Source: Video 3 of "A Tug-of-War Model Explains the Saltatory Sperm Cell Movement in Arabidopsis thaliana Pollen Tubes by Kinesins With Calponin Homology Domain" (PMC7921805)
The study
The authors germinate Arabidopsis thaliana pollen under a gel cushion of germination medium, film the two sperm cells inside the pollen tubes, track their positions, and compare the tracks with a computer model of transport by motor proteins. In pollen, the two sperm cells and the vegetative nucleus are normally linked in a complex called the male germ unit.

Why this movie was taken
It follows the two sperm cells of one pollen tube, to look at their movement in relation to the male germ unit. Bright field (grey) is overlaid with widefield fluorescence (green). The green is most likely the histone marker H2B-mTurquoise, which is highly expressed in sperm cells; the caption does not name the line. No drug treatment is mentioned. Single panel, 362 frames. The printed clock starts at 00:00 min and reads 00:10 min in the last frame; it may have restarted after 60 min (about 10 s per frame), but this is not stated. Scale bar 30 µm.

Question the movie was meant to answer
How does each of the two sperm cells move along the tube over time, and how do their positions relate to each other?

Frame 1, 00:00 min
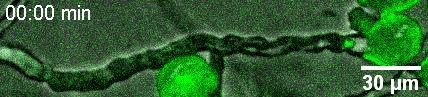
A pollen tube is one growing vegetative cell that carries two whole sperm cells inside its cytoplasm. Known from other work, it extends at its tip while actin cables and myosins stream organelles along the shank, and microtubules and kinesins may help position larger cargo. The sperm cells have no flagella and must be carried. They are normally joined to each other, and one is tethered to the vegetative nucleus by a cytoplasmic extension, forming the male germ unit. Tracking both sperm tests whether they travel as one linked cargo or can move separately.

Here the tube has already grown well over 100 µm from its grain, yet a compact nuclear signal, most likely H2B in sperm chromatin, sits in the tube just outside the grain. Dense cytoplasm fills the shank as far as a collar-like constriction at the distal bend. Contents beyond it are clear, so this may be a partition or a junction between tubes; no growing tip of this tube can be identified. Only one H2B spot is distinct: the second sperm may overlap it, lie out of focus, or still be hidden in the grain, whose glow is probably largely wall autofluorescence. The vegetative nucleus cannot be identified, so the state of its link to the sperm is unknown. A single frame cannot show whether the sperm is moving. The bright grain beside the mid-shank is a neighbour.

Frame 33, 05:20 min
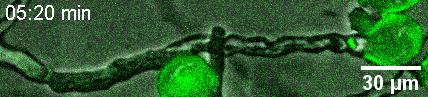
The labelled sperm are jostling in place rather than being carried toward the tip. The H2B signal shifts a few µm away from the grain by about 01:50, then drifts back, ending slightly nearer the grain than it began. It also lengthens and tilts, at times looking two-lobed, so both sperm may lie there overlapping, although one sperm turning would look similar.

Meanwhile, the tube's cytoplasm is being redistributed. From about 03:30, clear lumen flanked by dark strands spreads tipward past the mid-shank, where dense granular cytoplasm had filled the tube. This is probably vacuole expanding as cytoplasm moves forward, as is known in growing pollen tubes. The sperm therefore sit in an old, vacuolated region, perhaps short of sustained pull from the strands that remain. Small reversals fit brief, opposing motor or streaming forces, but do not identify a motor.

A second tube, beside the neighbouring grain, grows across the shank at roughly 2 µm/min, so tip growth is active in this preparation.

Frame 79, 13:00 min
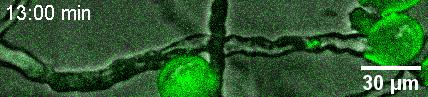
The sperm cells have switched from jostling to net transport toward the tip, advancing about 20 µm in under 8 min, but not steadily. The H2B signal moves about 10 µm by 07:00, with about half of that gained in a 30 s burst from 06:40 (roughly 10 µm/min). It then stalls, slips back about 2 µm by 09:10 and regains that by 10:30. A second run carries it about 12 µm farther by 12:10, at roughly 7 µm/min, before it slips back almost 3 µm by 13:00. This stop-and-go pattern with small reversals fits a cargo intermittently engaged with forward-moving cytoplasm or motors, with opposing pulls between runs; the movie does not show which.

The signal repeatedly resolves into two lobes along the tube, at 07:50 and 13:00, and looks compact at 11:40. This strengthens the case for two sperm travelling close together while changing orientation, as a linked pair would, though one elongated nucleus is not excluded.

Clear, probably vacuolar lumen lies behind them and at times ahead, so my suggestion that vacuolation deprived them of sustained pull now looks too strong. The crossing tube, by contrast, grows steadily at about 2 µm/min.

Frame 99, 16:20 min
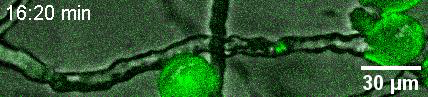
The sperm cells keep travelling tipward, now in clear bursts: about 16 µm in 3 min 20 s. The H2B signal advances to about 14:20, stalls for roughly a minute until 15:30, then accelerates, covering about 7 µm in the last 30 s (roughly 14 µm/min, somewhat faster than the earlier burst). No reversal is evident. Such a pause and release probably reflects the cargo re-engaging with motors or moving cytoplasm.

During the stall, the signal lies lengthwise in dark cytoplasm beside one wall, with a clear pocket just ahead. By 16:20 it has moved into that stretch and tilted across the tube. Cytoplasm and lumen thus rearrange around the sperm, but cause and effect cannot be separated. Two nuclei are not resolved, so any pair remains close.

Farther along, clear, probably vacuolar lumen replaces dense granular cytoplasm as far as the distal bend. Large-scale cytoplasmic redistribution therefore accompanies the run, although streaming alone need not drive it.

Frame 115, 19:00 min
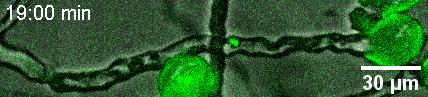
The sperm cells finish their fastest run so far and then stop. From 16:20 to 17:10 the H2B signal advances about 16 µm tipward at roughly 19 µm/min. It slows to 7-9 µm/min until 18:10, then holds position to within about 1 µm through 19:00, just short of the crossing tube.

During the run the signal lies mostly lengthwise. As it slows it moves to one side wall and tilts across the tube, and by 19:00 it has tilted the other way. The stalled cargo is therefore still being turned, probably by local streaming or uneven motor pulls. Pressure from the crossing tube could also slow it, but no narrowing is evident. The signal never separates, so any pair stays close.

Dense cytoplasm leads and surrounds the sperm early in the run, so shared flow may contribute. Cytoplasm farther along keeps rearranging during the stall, so streaming has not stopped throughout the tube. Dense cytoplasm refills the distal bend by 16:50-17:40, then partly clears: the earlier clearing was not a one-way advance of vacuole.

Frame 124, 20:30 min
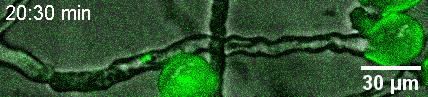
The sperm cells break out of their stall and make their fastest run yet, about 45 µm tipward in 90 s with no reversal. The H2B signal creeps at about 10 µm/min until 19:20, passes the crossing tube at 20-25 µm/min, then runs at about 45 µm/min until 20:20 before slowing. The crossing is therefore no lasting barrier, though a brief hindrance remains possible.

H2B now resolves into two bodies at 19:30, 19:40 and 20:20, about 3 µm apart and lying mostly along the tube. This strongly supports two sperm travelling in tandem. Their stable spacing while speed changes severalfold fits a physical link, although shared flow could also keep them together.

Dense granular cytoplasm fills the distal bend ahead of them by 20:20, while clearer lumen occupies the shank behind. A tipward surge of cytoplasm probably contributes to the run, but motor-driven transport remains equally possible. The vegetative nucleus is still not identifiable, so the pair's link to it is untested.

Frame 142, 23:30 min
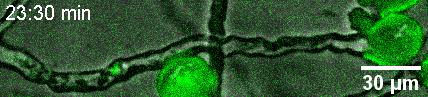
The sperm cells drop out of their fast run, slip backward, then resume slower transport, gaining about 16 µm tipward in 3 min. The H2B signal covers about 7 µm by 21:00 and creeps to 21:20. It then slips back about 5 µm by 21:50, their largest reversal so far. From there it advances at about 5-9 µm/min, with brief faster steps, to the entrance of the distal bend.

At 21:00, H2B again resolves into two bodies about 3 µm apart, now set obliquely across the tube. The signal then lies lengthwise, looks compact from about 22:10 to 23:00, and is tilted across the tube at 23:30. The pair therefore keeps its spacing while turning through a stop, as linked sperm would; the compact views are probably overlap.

A clear pocket just ahead of the sperm disappears as they slip back, so dense cytoplasm may have shifted against them. By 23:30 clear patches break up the dense cytoplasm in the bend while the sperm still advance, so their progress does not depend on a uniformly dense, forward-moving plug. Directional motor pull or local streaming remain possible.

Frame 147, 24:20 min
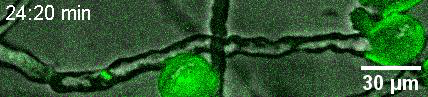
The sperm cells enter the distal bend as a close pair, advancing about 6 µm tipward in 50 s. The H2B signal covers roughly 4 µm by 24:10, little more than creeping between some frames, then gains 2-3 µm in the last 10 s (about 15 µm/min). Such a step probably marks renewed motor engagement or a local pulse of streaming.

H2B resolves into two bodies about 3 µm apart, roughly along the tube, at 23:50 and again at 24:10. By 24:20 the signal is a narrow rod set obliquely across the tube, so the pair has swung round as it sped up. Turning without separating again fits linked sperm.

Clear, probably vacuolar lumen trails close behind them and merges into a longer stretch by 24:20. Ahead, the broken clear patches join into one elongated pocket flanked by dark cytoplasm. The sperm therefore advance as lumen opens ahead, possibly along the remaining peripheral cytoplasm, which weakens the idea that a dense plug carries them.

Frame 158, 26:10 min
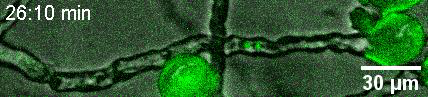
The sperm cells have reversed and been carried back toward the grain, their first long retrograde run. They creep about 1 µm tipward by 24:40, turn by 25:00, then cover roughly 75 µm by 26:10 at about 35-100 µm/min, faster than any forward run, and recross the neighbouring tube. All of the net advance since 19:00 is lost; they end about 9 µm nearer the grain than they were then.

H2B marks two distinct sperm. They lie about 5 µm apart at 25:00, stretch to about 11 µm at 25:50 as the leading one reaches the crossing, and return to about 5 µm by 26:10. My earlier emphasis on stable 3 µm spacing now looks too strong: any link must be extensible, or the two sperm can respond separately to shared transport.

The sperm pass through a shank dominated by clear lumen, probably along thin cytoplasmic strands, while denser cytoplasm later breaks up the lumen at the bend behind them. A rearward actomyosin stream is the more plausible carrier at up to about 1.7 µm/s: a processive minus-end-directed plant kinesin-14 from rice moved at only about 0.12 µm/s in vitro (PMC5852081). Microtubule transport is not excluded.

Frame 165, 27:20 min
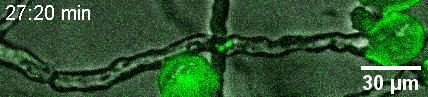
The sperm cells end their retrograde run and turn back toward the tip, so the reversal was temporary. They drift about 2 µm nearer the grain by 26:20, then turn. The pair creeps at roughly 7-9 µm/min until 26:40, speeds up, and jumps about 7 µm between 27:00 and 27:10 (about 40 µm/min). It then nearly stops at the crossing tube, having advanced about 16 µm from the turning point.

H2B marks two sperm throughout. Their spacing varies between about 4 and 6 µm, widest at 27:00 as they accelerate. Both reverse together without resuming the 11 µm stretch, as expected of an extensible link, though one shared stream could do the same. At the crossing they tilt across the tube and close to about 4.5 µm as the leading sperm slows. Compression there may hinder them, but an ordinary pause is equally possible.

Clear lumen becomes more continuous in the bend ahead by 27:00, so this advance probably follows peripheral cytoplasm, by motors or streaming, rather than a dense plug.

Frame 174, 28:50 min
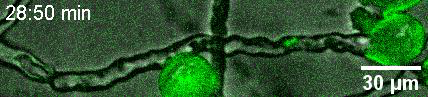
The sperm cells stall at the crossing tube, then reverse again and run back toward the grain. Before reversing, the tipward sperm edges about 1 µm forward while its partner barely moves, so their spacing opens from about 4.5 to 6 µm by 27:40. Both are then carried rearward at about 50-57 µm/min until 28:00, averaging about 40 µm/min to 28:20. They shift only about 1 µm by 28:40, then creep. They finish about 32 µm back, some 15 µm nearer the grain than their previous turning point.

H2B shows spacing back near 4.5 µm during the run, with the two signals nearly merged at 28:50. Brief stretching followed by joint reversal suggests opposing pulls on an extensible link, though uneven streaming could do this too.

The pair travels in dark cytoplasm, and clear, probably vacuolar lumen becomes more continuous behind it. Cytoplasm therefore probably moves rearward with the sperm, which favours streaming or shared actomyosin transport without excluding microtubule motors. The crossing may have delayed them, but did not trap them.

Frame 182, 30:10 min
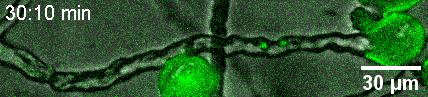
The sperm cells end their rearward run and turn back toward the tip, but the leading one now pulls away from its partner. The pair slips about 1.5 µm farther toward the grain by 29:00, advances about 4 µm tipward by 29:20, then pauses until about 29:30. H2B next shows the leading sperm accelerating, to about 13 µm/min by 30:00 and nearly 30 µm/min in the last 10 s. Its partner follows more slowly and nearly stalls at the end, about 5 µm/min.

Their spacing therefore opens from about 3-4 to 9-10 µm, approaching the stretch seen during the long retrograde run. This shows that separation also occurs during forward movement. Force probably acts mainly on the leader, with the follower towed by an extensible link or held back by drag; separate motor engagement or uneven streaming is equally possible. They separate as the leader crosses from one wall over clear lumen at a slight kink, where the follower could be hindered. Whether the leader is the sperm tethered to the vegetative nucleus is unknown.

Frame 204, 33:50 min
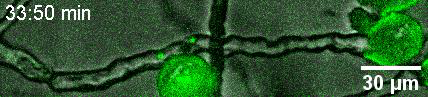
The two sperm cells resume net transport tipward and pass the crossing tube, but in inchworm fashion rather than as a rigid pair. The leader advances about 52 µm, averaging about 15 µm/min but ranging from near standstill (31:10-31:40) to bursts of 40-50 µm/min, while its partner alternates between stalling and catching up. H2B spacing opens to about 12 µm by 30:30, closes to about 7 µm by 30:50, and reopens to about 15 µm by 31:10 as the leader jumps ahead. It closes to about 5 µm by 32:00: the follower surges at about 50-60 µm/min for 20 s while the leader is also moving off.

They pass the crossing together by 32:10. The follower then almost stops by 32:40 against one wall, where the tube curves past the neighbouring grain. The leader continues, stretching the spacing to about 18 µm, the widest so far.

The catch-up could be recoil of an extensible link or independent motor engagement. Both stalls occur near bends, so local hindrance is plausible. Because the leader advances while its partner scarcely moves, uniform bulk flow cannot explain their motion. Any link must now extend well beyond the earlier 11 µm, or may be loosened or broken; H2B cannot show it.

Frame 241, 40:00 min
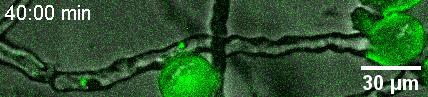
The two sperm cells now move largely independently. The leader shuttles over tens of µm while its partner stays near the wall where it had stalled. H2B shows the leader about 45 µm farther tipward by 34:50, back almost to where it began by 35:20, and forward again into the distal bend by 37:10. Its fastest stretches reach about 95-105 µm/min in both directions. It lingers in the bend, drifting over about 8 µm, until 39:40, then slips back about 14 µm by 40:00. Spacing swings from 18 to about 62, 25 and 75 µm, then 53 µm.

The follower slips about 7 µm grainward during the leader's rearward run, returns, and otherwise barely moves until 39:40, when it drifts about 6 µm tipward. A grainward pulse of cytoplasm could have caught both, since a tether would not push the follower ahead of the returning leader.

The follower is not towed as the gap widens, so the earlier inchworm, extensible-link reading looks too strong: the sperm–sperm link has probably broken, though an extremely thin, slack tether cannot be excluded. Their late convergence could be recoil or coincidence.

Local streaming or separate motor engagement could drive the leader while the follower is held near the wall. A dark body often lies behind the leader, but they separate by 39:30; whether it is the vegetative nucleus is unknown.

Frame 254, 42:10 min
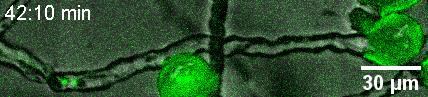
The two sperm cells meet again: the leader runs back, the follower comes free of the wall, and both then travel tipward. The leader backtracks about 30 µm by 40:50, reaching about 100 µm/min, while its partner gains only 2-3 µm, so the gap closes from 53 to about 20 µm. The leader then turns, and the follower accelerates tipward and overtakes the remaining distance. By 41:10 they lie side by side near the neighbouring grain, 2-5 µm apart until 41:20. They then part again to about 13-16 µm as one bolts tipward at about 100 µm/min and the other follows at about 40-45 µm/min. The first stops at the distal bend by 41:40, and the second closes to about 5 µm at 42:10.

Because they overlap at 41:10, either could be the one that leads afterward; the former follower may have passed its partner.

The leader's rearward run past an almost stationary partner excludes a single uniform flow. Recoil of a very extensible tether, separate motors or opposing streaming lanes could each bring them together. Their meeting and joint run mean my conclusion that the link had probably broken now looks too strong, though they do not prove it survived. The leader passes a dark body while reversing, so the two are not moving as one rigid unit.

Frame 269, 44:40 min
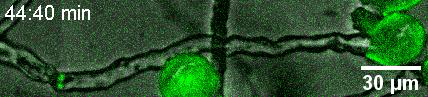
The sperm cells park at the distal bend and swing from tandem to side by side. The rear sperm gains about 6 µm tipward while the front one gains only about 2 µm, so their order along the tube disappears. H2B shows the pair tilted by 42:40, compact at 43:00 and almost straight across the tube from 43:20. The pair then edges about 1 µm tipward by 43:50 and holds position through 44:40, its two bodies 3-4 µm apart.

This close, lasting pairing after wide separation fits a surviving tether that has shortened, and further weakens the idea of a broken link. Simple crowding at the bend could also hold them together.

Streaming has not stopped: clear lumen beyond the bend keeps changing shape, and dark bodies shift within the shank. The pair is therefore probably held locally, by the constriction that has marked the bend since the start, by the dark cytoplasm that surrounds it by 44:20, or by balanced motor pulls. A sperm stopped here before, which favours a local hindrance without proving it.

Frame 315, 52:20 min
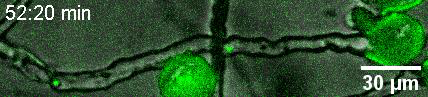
The paired sperm cells separate again, and this time one runs far back toward the grain while its partner stays near the distal bend. H2B is compact at 46:00, but by 47:10 both sperm have moved rearward, one about 12 µm and the other about 42 µm. The second then covers about 73 µm in 30 s, peaking near 190 µm/min, the fastest run yet. At 47:40 it lies far past the crossing tube, about 105 µm from its partner, the widest gap yet.

It turns at once, creeps and then hurries about 35 µm tipward by 49:40, slips back about 9 µm across the crossing and lingers there. Its partner creeps tipward to the bend by about 50:40 and stays.

The partner is not towed, so my reading of a shortened, surviving tether now looks too strong; crowding at the bend could explain that pairing. Opposing streaming lanes or separate motor engagement are likelier. The peak, about 3 µm/s, matches myosin-driven compartments in tobacco-family leaf cells (PMC4591342), so actomyosin streaming probably drives this run. A dark partition still closes the bend between clear pockets, as it has since the first frames. It may be an existing callose plug or a junction, and may be what stops sperm there.

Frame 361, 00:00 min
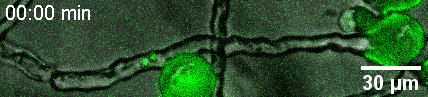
The two sperm cells come back together after their widest separation, this time by travelling toward each other. H2B first shows one sperm held at the distal bend while the other lingers behind the crossing, then leaps about 20 µm farther toward the grain between 54:40 and 54:50, opening the gap to roughly 110 µm. That sperm turns tipward, gaining about 10 µm by 56:00. Its partner leaves the bend only from about 57:10. Both then move in opposite directions in bursts, at about 30-110 µm/min, and close to about 35 µm by 58:20. They wait there, the bend-side sperm slipping back a few µm. A second burst from 59:10 brings them to about 5 µm apart by 59:40, near the neighbouring grain, where they stay paired through the restarted clock (probably 60 min elapsed).

Opposite movement during both bursts rules out a single bulk flow. Opposing streaming lanes or separate motors fit. A tether recoiling from both ends would also converge them, but the partner sat still while the gap was greatest, so I favour independent transport.

The sharp boundary across the bend remains after the sperm leaves, as it has since the first frames. This favours a fixed structure, a callose plug or junction, over mobile cytoplasm.

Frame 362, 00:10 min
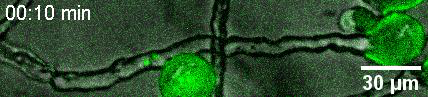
The two sperm cells remain together as a pair near the neighbouring grain. H2B still marks two bodies about 5 µm apart, and they have shifted by less than 1 µm, no more than tracking error. This extends an arrest that began about 30 s earlier, when their fast approach ended at this familiar spacing. They stop beside each other rather than passing at speed, which could reflect a restored association, a surviving tether at its short length, a shared pocket of cytoplasm, or simply a brief pause; half a minute cannot separate these.

The boundary at the distal bend is still in place, with granular material beside it. The walls look different from early in the movie, so focus has shifted, and whether the boundary is a callose plug stays tentative.

The movie thus ends with the sperm paired, but their earlier separations and opposite runs show that they need not travel as one rigid male germ unit. The vegetative nucleus remains unidentified.

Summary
A pollen tube is a single vegetative cell that must carry its non-motile sperm cells through its own cytoplasm. Here the H2B-marked sperm began beside the grain and jostled there until about 05:20. They then moved tipward in stop-and-go bursts with slips of up to about 5 µm, passing the crossing tube and running at up to about 45 µm/min (19:20-20:20). As a close pair they reached the distal bend by 24:20, ran back about 75 µm by 26:10, and shuttled around the crossing until 30:10. They then separated. One sperm ran back and forth while its partner lingered near a wall (to 40:00). They met side by side at 41:10 and paired at the bend from 42:10. They parted again from about 46:00, reaching gaps of roughly 105 µm (47:40) and 110 µm (55:00), and converged from opposite sides by 59:40. They ended paired, about 100 µm from where they started. Over the same hour, clear, probably vacuolar lumen replaced much of the shank's dense cytoplasm. The fastest runs, near 190 µm/min or 3 µm/s, fit actomyosin streaming best, because a processive plant kinesin-14 moves at only about 0.12 µm/s in vitro (PMC5852081). The movie marks neither filament system, so slower microtubule transport remains possible.

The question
The movie answers this partly. It shows clearly that both sperm move bidirectionally, with pauses, reversals and speeds from near zero to more than 100 µm/min, peaking near 190 µm/min in one sperm. Their positions are closely related early on: two bodies about 3 µm apart resolve around 20:20, and the pair reverses together at 25:00-28:20, with spacing of about 4-11 µm. From 30:10 the relation loosens. One moves while the other stalls (33:50-40:50), and they travel in opposite directions (57:20-58:10 and 59:10-59:40), yet they reunite at 41:10-42:10 and at the end. They therefore need not move as one rigid unit. Whether a tether persists is unresolved, because H2B marks only chromatin. The vegetative nucleus is never identified, so their relation to the whole male germ unit remains untested. Which sperm is which is lost at 41:10, when the two overlap.

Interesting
1. Sperm repeatedly stop at the far end of the distal bend (about 37:10-39:40, 41:40-46:20 and 50:40-57:10), and neither clearly passes it. A collar and boundary are already there in the first frames, so the barrier did not form during the movie. An existing callose plug could confine the sperm to the older tube. Plugs do seal off sperm and vegetative nucleus in transport-defective mutants, where the first forms about 50 µm from the grain (PMC8062503); this boundary is about 165 µm away, so it would be a later plug, or a junction with another tube. My confidence is moderate for a fixed barrier and low for callose. Aniline blue staining during sperm tracking would test this.

2. The sperm separate by up to about 110 µm, yet repeatedly reunite at 2-5 µm. This could mean that a highly extensible link survives, or that independent sperm meet where transport stalls. I am confident of the separations and reunions, but not of the cause. A sperm plasma-membrane marker, a vegetative-nucleus marker and laser cutting between the sperm would help.

3. Long reversals begin only after 24:20, when lumen dominates much of the shank. Vacuolation may leave the sperm in thin, oppositely directed actomyosin streams, with microtubules no longer steadying them. In other work, depolymerizing microtubules made the vegetative nucleus move faster and swing farther both ways, while blocking actomyosin slowed it (PMC11211427). My confidence is low, from one tube. Tonoplast and actin or microtubule markers, with separate inhibitors, could test this.

